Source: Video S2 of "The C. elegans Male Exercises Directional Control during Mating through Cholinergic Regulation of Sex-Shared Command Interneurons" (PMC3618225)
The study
The authors use laser cell ablation, optogenetics and mutants to ask which neurons control a male's direction of movement when his tail touches a mate.

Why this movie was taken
It shows a male lacking PVY, a male-specific interneuron in the tail that receives input from tail sensory neurons. PVY was killed with a laser at the L4 stage; the male was filmed the next day as a virgin adult. In these assays one male is placed on a small bacterial lawn with five virgin adult unc-64; lite-1 hermaphrodites, chosen because they are sluggish (mean length 1044 µm). Video S1 is the wild-type control. Single greyscale panel, no fluorescent marker visible, no scale bar. A yellow clock is printed at top left (apparently h:min:s); it reads 54.042 s in the first frame and 55.129 s in the last, too little for the number of frames, so the movie may be spliced from separate clips or the clock may restart; real duration is uncertain.

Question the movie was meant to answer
Without PVY, how does the male behave when his tail meets a hermaphrodite, in direction and speed of movement and in tail contact?

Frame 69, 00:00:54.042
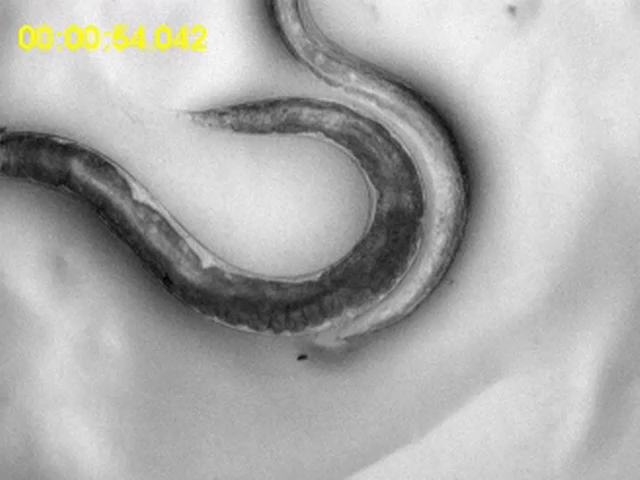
The system is a mating pair and the male tail circuit that turns touch into movement. Normally, sensory rays in the male's tail fan detect a mate. He presses the tail's ventral side to her, backs along her body, turns at her ends and stops at the vulva. Wiring studies show ray input to PVY and strong PVY output to AVA, a command interneuron for backward locomotion. PVY is therefore well placed to turn mate contact into sustained reversal, and losing it tests whether he can still reverse, at what speed, and whether his tail keeps contact.

In this frame the male, thinner and paler, lies along the outer curve of the darker, broader hermaphrodite, whose body tapers to a whip-like tail. His tail end sits at or very near her mid-body surface, pointing toward her anterior, while the rest of him follows her flank toward her tail and leaves the field. He has thus found a mate, and ablation has not prevented this close apposition. Backing would carry his tail toward her head; forward movement would draw it toward her tail. One frame gives neither direction nor speed, and I cannot confidently locate her vulva or tell whether his rays are fully pressed to her.

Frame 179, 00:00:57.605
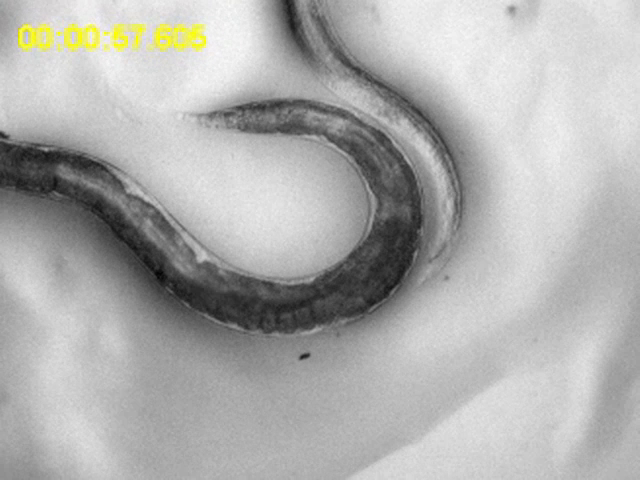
The male fails to turn tail contact into reversal: he crawls forward, drawing his tail down the hermaphrodite's flank toward her tail. The tail end slips from her mid-body to her posterior half, while the body ahead of it follows its own curve out of the field. She barely shifts, so the movement is his. Scaled by the mean mate length, the tail travels very roughly 130 µm in 3.6 s; it starts slowly, moves fastest around 55–56.5 s, then slows. The movie's own caption calls this contact response defective.

His tail tip stays close to her surface as a small gap opens along the body just ahead of it, so nearness alone does not secure reversal; whether the rays are pressed down is still unclear. Probably, without PVY, ray input excites AVA too weakly to overcome forward drive through AVB and the B-type motor neurons. Weak ray contact could also contribute, and a single bout cannot separate these causes.

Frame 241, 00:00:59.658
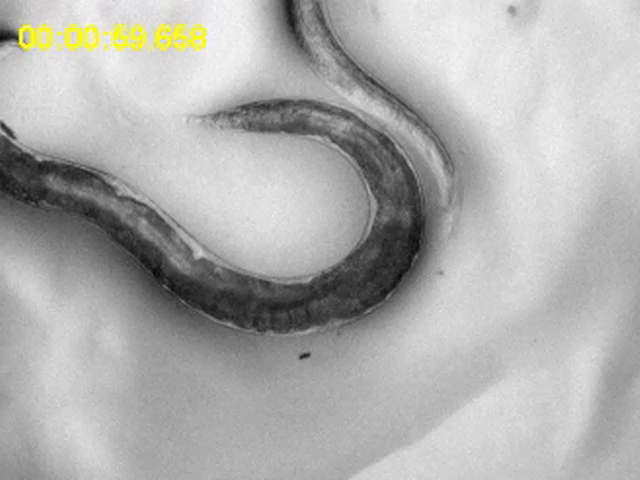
The male is now losing his hold on his mate as well as failing to reverse. He keeps creeping forward, slowly until about 59 s and then faster, so his tail slides very roughly 50–60 µm further toward her tail. At the same time the tail end lifts off her flank, leaving a clear strip of open lawn between its tip and her cuticle. Her mid-body and tail hold still while only her front half bends slightly, so the separation is his doing.

Forward movement came first, while the tip still lay against her, and the wide gap came later. This weakens the idea that he went forward simply because contact had been lost, though poorly pressed rays remain possible. Normally ventral curling, driven partly by male diagonal muscles, keeps the rays on the mate. Here forward drive is probably pulling the tail away faster than curling can hold it, and less ray contact would in turn further weaken any signal to reverse.

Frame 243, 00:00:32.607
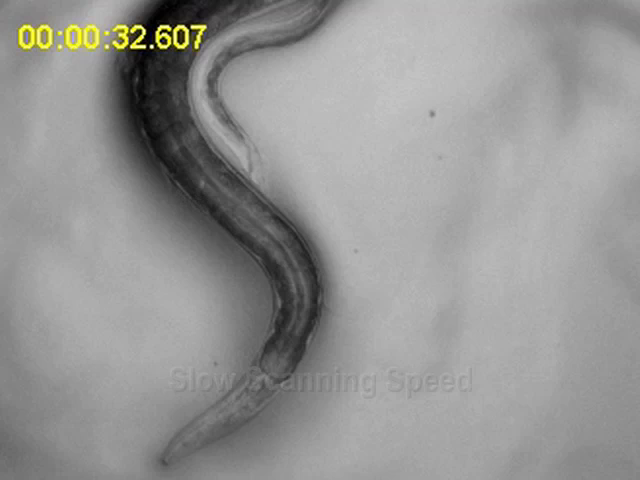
The movie has cut to another bout: the clock drops to 32.6 s and the hermaphrodite's posture is new, so her mate's recontact cannot be inferred from the separation just seen, nor can I tell whether this is the same male. Here the male lies along his mate with his tail fan at or against her flank, tip toward what is probably her head, judging by the pale pharyngeal region ahead of the dark intestine. Without PVY, then, a male can still align his tail closely with a mate.

Backing from here would carry the fan toward her head. The movie's caption calls this slow scanning, but a single frame shows neither his direction nor his speed. If he does back up, PVY would not be strictly required for reversal. Other ray targets, perhaps including PVX, could supply AVA with weaker excitation, enough to start backing but not to drive it at normal speed.

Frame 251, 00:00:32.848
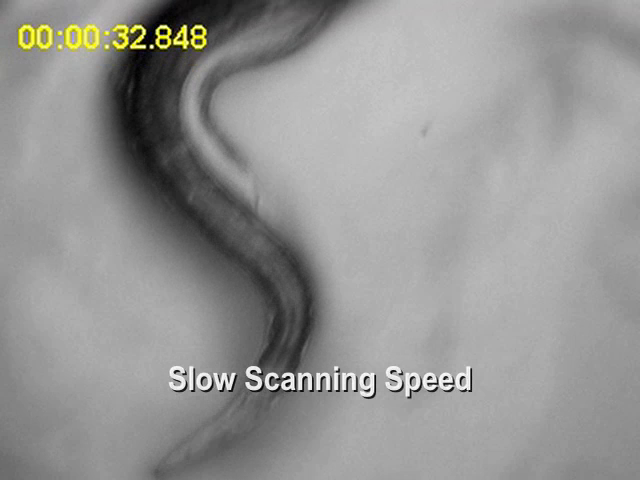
The male is backing: relative to landmarks on his mate's body, his tail fan advances toward what is probably her head at every step of the interval, and the body behind it slides along the same curve. The whole field shifts and blurs at the end, so only movement relative to her counts; by that measure the fan gains very roughly 30 µm, scaled from the probable length of her pharynx. The fan stays at her flank with no visible gap, unlike in the forward-moving bout.

If the ablation was complete, PVY is thus not strictly required to start reversal. Some ray input probably still reaches AVA through other routes, enough for AVA and the A-type motor neurons to prevail briefly over forward drive. Persistent ventral curling may help keep the rays engaged and that input flowing.

By the clock, 0.24 s, this brief advance is not obviously slow, so the captioned speed defect needs a longer stretch and comparison with the wild type.

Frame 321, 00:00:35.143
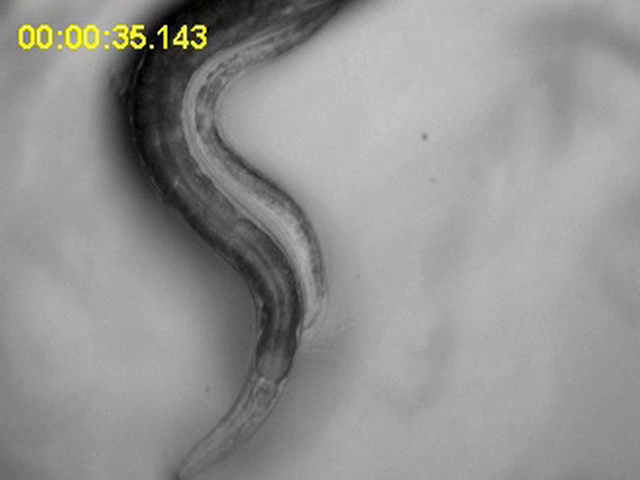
The male keeps backing along his mate, so he can sustain reversal as well as start it, though at uneven speed. His fan passes the outside of her bend, nearing the base of her probable pharynx. Her body barely shifts, so he makes the movement. Using her probable pharynx for scale, he covers very roughly 140 µm in 2.3 s, about 60 µm/s on average. He slows to perhaps half that from 33.3 to 33.9 s, speeds up until about 34.7 s, then eases again without turning forward.

His fan stays at her flank and his body follows her curve, even during the slow phase. Visible loss of contact is therefore an unlikely cause of the slowing, although poor ray pressure could escape notice. Probably the remaining ray input holds AVA above the threshold for reversal but, without PVY, drives it weakly and variably. Friction could also vary his speed. Whether this is slower than normal rests on the caption and the wild-type comparison.

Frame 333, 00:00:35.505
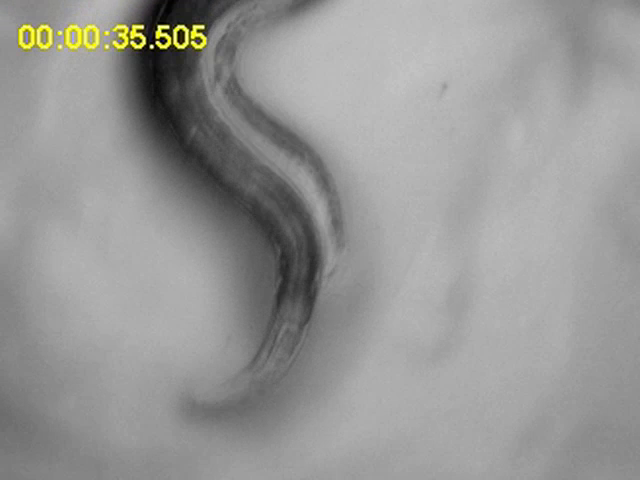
The male's backing has all but stopped: after the easing from 34.7 s, his fan gains almost no ground and stays beside the front of his mate's intestine, just short of her probable pharynx. Only the field moves, carrying both worms and a speck on the lawn together. At his earlier average he would have covered about 20 µm in this 0.36 s, enough to see. He does not slide forward either, and his fan stays at her flank.

Reversal has therefore paused without visible loss of contact. Probably weak, fluctuating AVA drive has fallen to rough balance with forward drive, while the ventral curl that holds the tail in place continues. Such a short pause could also be ordinary slowing before a turn at her head, or friction, so it does not by itself show a PVY effect.

Meanwhile the hermaphrodite bends her head tip away from his side by very roughly 20 µm, supporting its identification as her head. Her trunk stays still, so the bend does not account for his stop.

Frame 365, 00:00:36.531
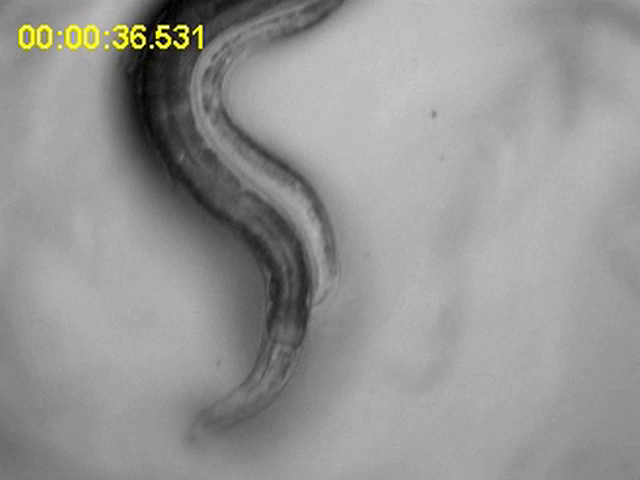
The male's reversal remains stalled: for another second his fan gains no measurable ground on his mate, extending the stop to about 1.4 s. Both worms shift together with a speck on the lawn, so that shared movement is not locomotion. The fan stays against her flank and no gap opens, as it did during the forward bout, so tail apposition outlasts backward drive.

Her pharynx–intestine junction, now clearer, puts his fan beside the anterior intestine, roughly 40–50 µm behind the pharynx. That is well short of her nose, and his tail shows no deepening ventral curl, which weakens the idea that he is slowing to turn. Nor is this mid-body, where the vulva lies.

Probably the remaining ray input, without PVY, holds AVA too close to balance with forward drive to keep him backing, while separate control of tail muscles maintains his posture. His low overall speed in this bout thus comes partly from stopping; friction or weak ray pressure remain possible. Her head tip swings only slightly and her trunk is still, so she is not visibly driving the stop.

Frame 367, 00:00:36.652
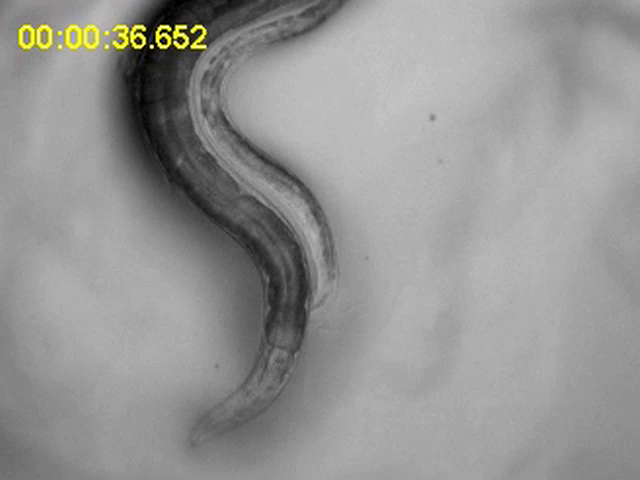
The male's backing remains stalled: over another 0.12 s his fan gains no measurable ground on his mate's pharynx–intestine junction, extending the stop to about 1.5 s. At his earlier average he would have covered only about 7 µm, so this interval adds little by itself. The small displacement of his tail matches that of her body and the specks on the lawn, so it is not locomotion.

Sharper focus, which accounts for the apparent change in both bodies, strengthens two earlier readings. Her terminal pharyngeal bulb and its junction with the intestine are clearer, confirming that this is her head end and that he has stopped short of it. His posterior body follows her flank closely, with the fan tip still at her surface and no open lawn between. Gross separation therefore does not explain the stall, though the pressure on individual rays is unseen. Weak drive to AVA without PVY remains a plausible cause, but this frame cannot test it.

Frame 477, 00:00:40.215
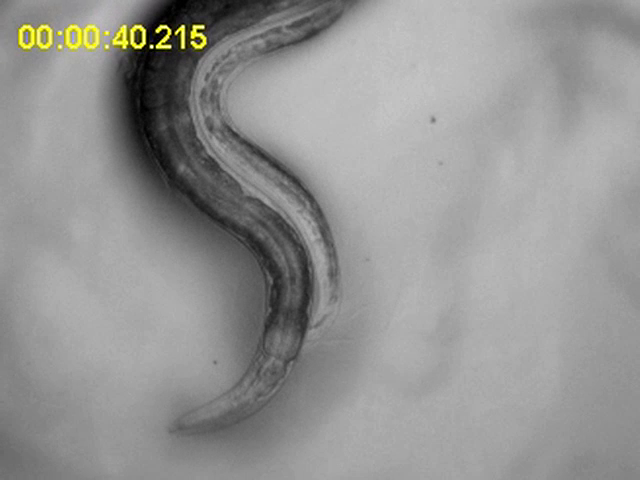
The male resumes backing, but only as a brief creep. His fan holds its place relative to his mate's pharynx–intestine junction until about 38.6 s, so the stall lasts about 3.5 s. It then gains very roughly 15 µm in less than a second, at perhaps 15–20 µm/s against his earlier 60, and stops again by about 39.4 s, about 30 µm behind the pharynx. Against specks on the lawn the fan travels about twice as far, but her anterior body creeps headward too, so part of its displacement is hers.

The fan stays at her flank with no visible gap, and he neither slips forward nor deepens his curl to turn. The stall was therefore reversible and not preparation for an immediate turn. Probably the remaining ray input, without PVY, lets AVA drive hover near threshold and only intermittently move him.

Her head swings sharply away from his side by 37.9 s and later partly straightens; her movement may have eased friction or refreshed ray contact, so his restart need not be purely internal.

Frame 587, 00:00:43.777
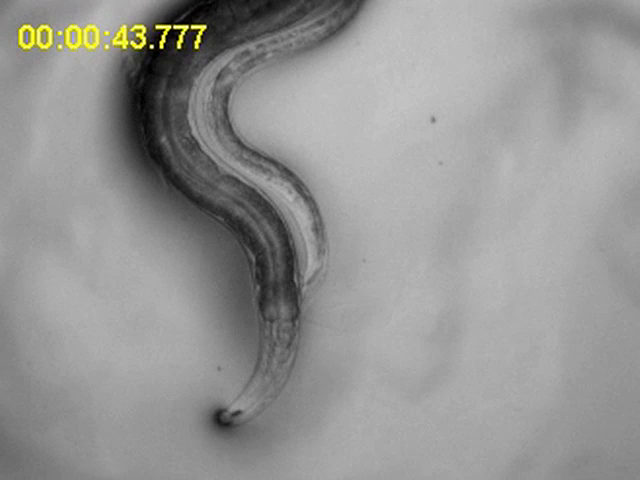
The male's backing stalls again: his fan makes no clear gain on his mate's pharynx–intestine junction, staying beside the front of her intestine, short of the pharynx. The pair does move, though in the opposite direction. With the lawn specks nearly still, her junction, nose and intestinal landmarks all draw tailward, so she is probably backing up. The junction travels very roughly 40 µm in 3.6 s, and his fan goes with it.

Over the lawn his tail is thus displaced forward, but this is not the forward slide along her seen in the first bout. He may be carried passively by surface tension and ventral curl, or be crawling forward just enough to keep pace; these frames cannot separate the two, nor exclude his pulling on her. Again tail apposition outlasts effective reversal.

Weak AVA drive without PVY still fits, but her movement is a confound: a change in friction or ray contact could also affect his progress. Her head straightens meanwhile, while his tail shows no turn around her.

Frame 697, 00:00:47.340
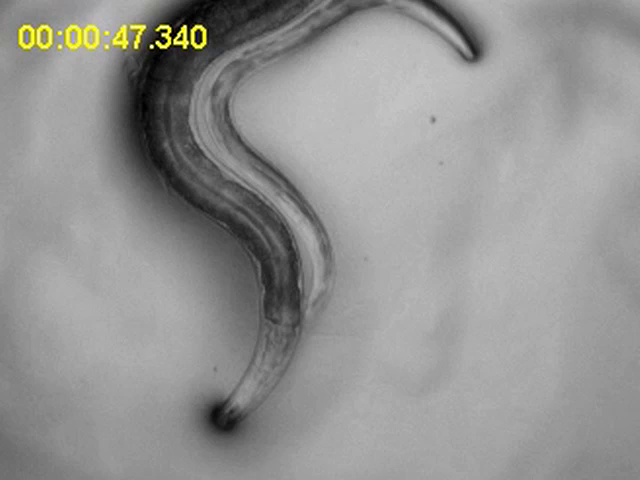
The male breaks the stall with a burst of backing, then switches to forward movement before reaching his mate's nose. From about 44.8 s his fan speeds up, passes her pharynx–intestine junction at about 45.1 s and lies beside her pharynx by 45.5 s, reaching its furthest point at about 45.85 s: a gain of very roughly 90 µm in a second. It turns round almost at once, drifting back from about 45.9 s and faster from about 46.6 s, and ends some 70–80 µm back, near the junction. The junction itself moves little, so both movements are mainly his.

The burst peaks at roughly 100 µm/s, above his earlier average of about 60 µm/s, so residual circuitry can still drive reversal harder than it has so far. It remains well below the very roughly 300 µm/s at which the wild-type male of Video S1 scans, so both the strength and the persistence of reversal drive look reduced. Probably residual ray input pushes AVA above threshold only briefly before AVB-driven forward movement wins. As he goes forward, what is probably his head bends into view.

The fan tip still lies close to her flank, but the body just ahead of it bows slightly away, as in the first bout. Her head bends throughout, so altered ray contact could have helped trigger either switch.

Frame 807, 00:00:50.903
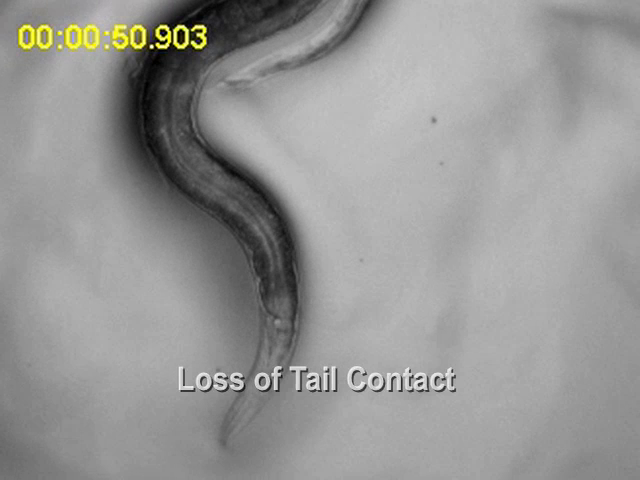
The male abandons scanning: he keeps crawling forward, drawing his tail toward his mate's mid-body, and finally loses contact. Relative to her pharynx–intestine junction, which stays nearly still, his fan slides back very roughly 350 µm in 3.6 s. He slows until about 49.7 s, then pulls away fast, perhaps 150 µm/s or more.

His tail resists briefly. From about 48.5 to 49.7 s its end flexes toward her, keeping the tip on her flank while the body just ahead arches away. By 50.4 s that flexion has eased, and at 50.9 s the tail projects from her flank with a narrow gap at its tip.

As in the first bout, forward movement precedes separation, so losing contact did not start the switch. Probably, without PVY, residual ray input no longer holds AVA above AVB-driven forward movement, and ventral curling cannot then anchor the fan. The tail detaches at the inside of her bend, so her curvature may also have helped peel it off.

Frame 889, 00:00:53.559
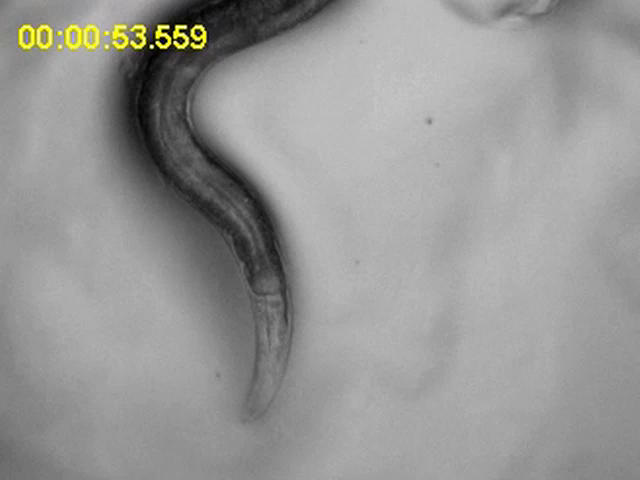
The male leaves his mate outright, with no visible reversal to restore contact. His tail crosses open lawn at very roughly 100 µm/s until 51.4 s, then perhaps 200 µm/s, and has left the field by about 52.0 s. At 51.4 s its end is still hooked toward her, so bending of the tail can persist without touch. Whether that is ventral curling or a forward-crawling wave is unclear. With the rays off her, ray excitation of AVA has presumably ended, leaving AVB-driven forward crawling unopposed.

A pale, curved worm then slides through the field's edge, well away from her. From about 53.2 s its free end, which bears a pale margin, trails round the bend at roughly 150 µm/s, leaving a faint groove in the lawn behind it. The timing, the speed and the pale trailing end suit this male's tail as he loops round crawling forward, though his identity is not certain; no recontact is visible.

The hermaphrodite now draws back very roughly 30 µm along her own curve and straightens her head, without him attached. She can therefore back up unaided, which weakens the idea that he pulled her during her earlier tailward shift.

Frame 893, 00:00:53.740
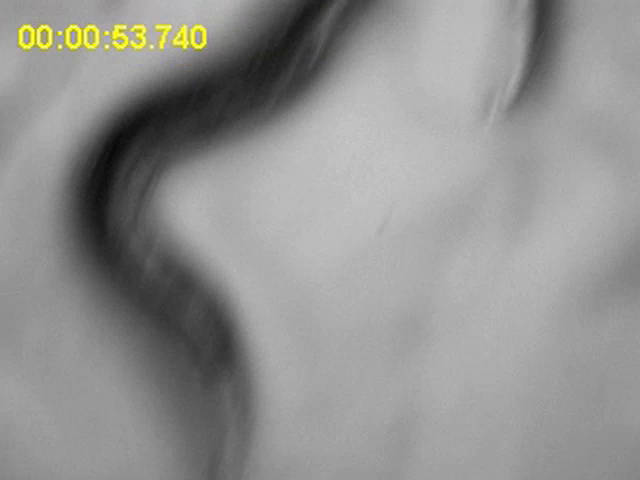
The male and his mate remain apart: no tail touches the hermaphrodite, so no renewed ray input is visible and this interval holds no new test of the response to contact. The field is moved and blurs, carrying her bend and the lawn specks together, so the apparent displacement of her body is not locomotion and gives no evidence that she is still backing.

The same field shift brings more of the pale worm into view, still well clear of her flank. What it reveals is the free end that had just been trailing round the bend, now hanging from a body that leads away from her. The field is moved toward this worm, as if to keep it in view, which again favours its being the male that left, seen tail last. Blur leaves the rays unresolved and any travel uncertain, although the end lies slightly further from her than before. At his last speed the male would cover only about 25–35 µm in 0.18 s, so the absence of recontact says little about whether he is searching for her again.

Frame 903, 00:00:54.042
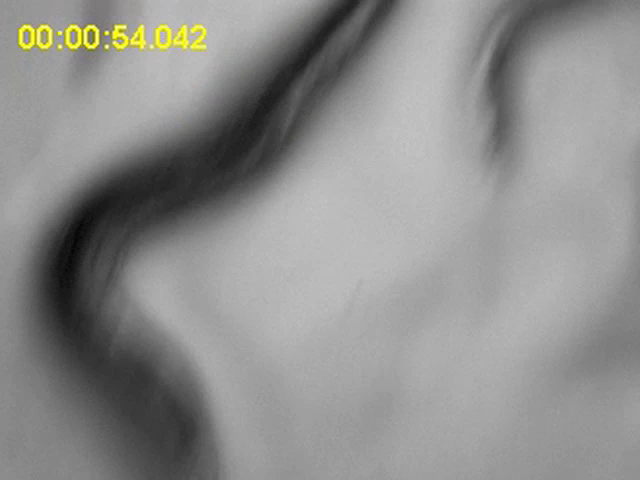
The pair stays apart, so the male's tail circuit still receives no visible contact input. The pale worm, however, is clearly active: relative to a speck on the lawn, its near end swings steadily away from the hermaphrodite by roughly half her body width and draws back slightly, while the body behind it shifts a little toward her. This is bending rather than the field shift, which carries the speck and her bend together.

Brief sharper focus shows a tapering free end with a pale, slightly flared extension beyond the body, like the male's fan seen in profile during the bout and unlike the blunt, dark-rimmed head that bent into view earlier. It is therefore probably his tail, although no single ray is resolved. The swing and small withdrawal then fit a body wave reaching the tail during forward crawling, as expected with AVB drive unopposed by ray input.

The hermaphrodite makes no clear movement of her own, so the widening gap comes from the other worm.

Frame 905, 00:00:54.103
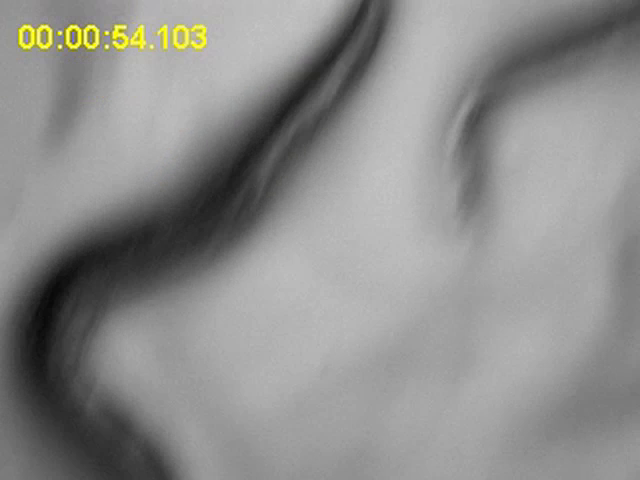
The male and his mate stay apart, and neither visibly changes posture in this 0.06 s, so his tail circuit receives no new contact test. The hermaphrodite's bend, the pale worm and the dim shadow beyond her all shift together by nearly the same amount. The field has therefore been moved again, and the displacement is not crawling by either worm.

That shift reveals more of the pale worm, probably the male seen from behind: its body runs away from her, then bends so that the free end hangs alongside open lawn. The hooked shape could be a tail held in ventral curl or simply the last part of a crawling wave, and blur hides the fan here. Its swing away from her does not measurably continue, although the interval is short and the blur could hide a few micrometres. Bringing this worm further into view again favours its being the male, but shows neither renewed search nor reversal.

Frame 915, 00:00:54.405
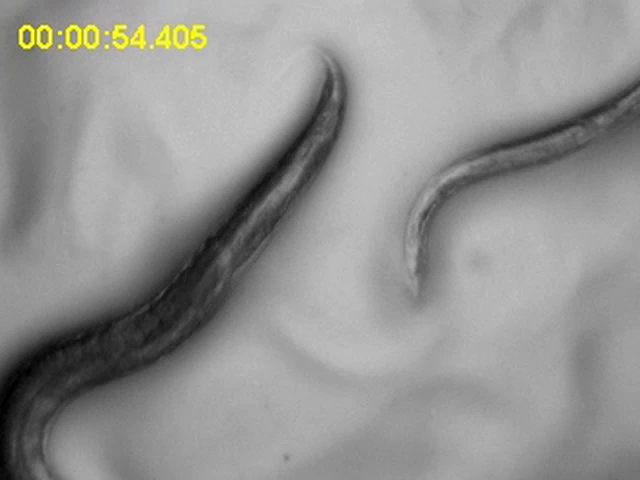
The pale worm, probably the departing male, slides a little further along its own curve. Against a mark on the lawn its free end withdraws step by step by very roughly 10–20 µm in the last 0.24 s, and texture in the bend behind it slips onward while the bend itself stays nearly in place, so the body threads through the hook. Blur exaggerates the tip's earlier reach, and the hermaphrodite also appears to shift a few micrometres against the same mark, so only part of this need be real movement.

Sharper focus shows a slim body ending in a narrow point, which suits a male tail in profile better than a blunt head, although rays remain unresolved. As the tail, it shows him still creeping forward, as expected with AVB and B-type motor neurons unopposed by ray input. The hook then looks more like a body wave in crawling than held ventral curl.

The hermaphrodite stays nearly still relative to the lawn, about two body widths away. Without touch, this forward movement is not itself evidence of a PVY defect.

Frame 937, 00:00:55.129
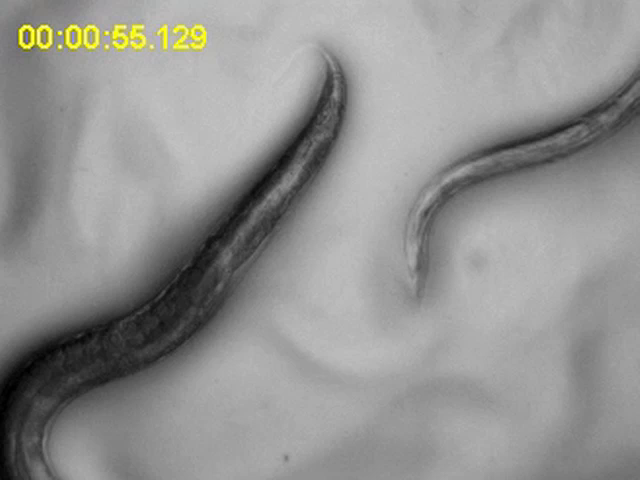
The pale worm, probably the male, pauses: for about 0.7 s it holds its hooked posture without clear travel against the lawn, and its tip changes by only a few micrometres as focus changes. The slide seen just before was therefore brief. A pause without touch favours neither AVA nor AVB in any way that bears on PVY.

The hermaphrodite also stays still, about two body widths away, so his rays receive no contact input and reversal is not being tested.

The movie ends with the male off his mate. Across the bouts, contact without PVY was followed once by forward movement and once by uneven backing with long stalls, ending in forward movement; separation came after forward movement both times. Reversal therefore remains possible, but is poorly sustained. This fits PVY strengthening ray excitation of AVA, though residual circuitry is inferred, and the case rests on the wild-type comparison and more males.

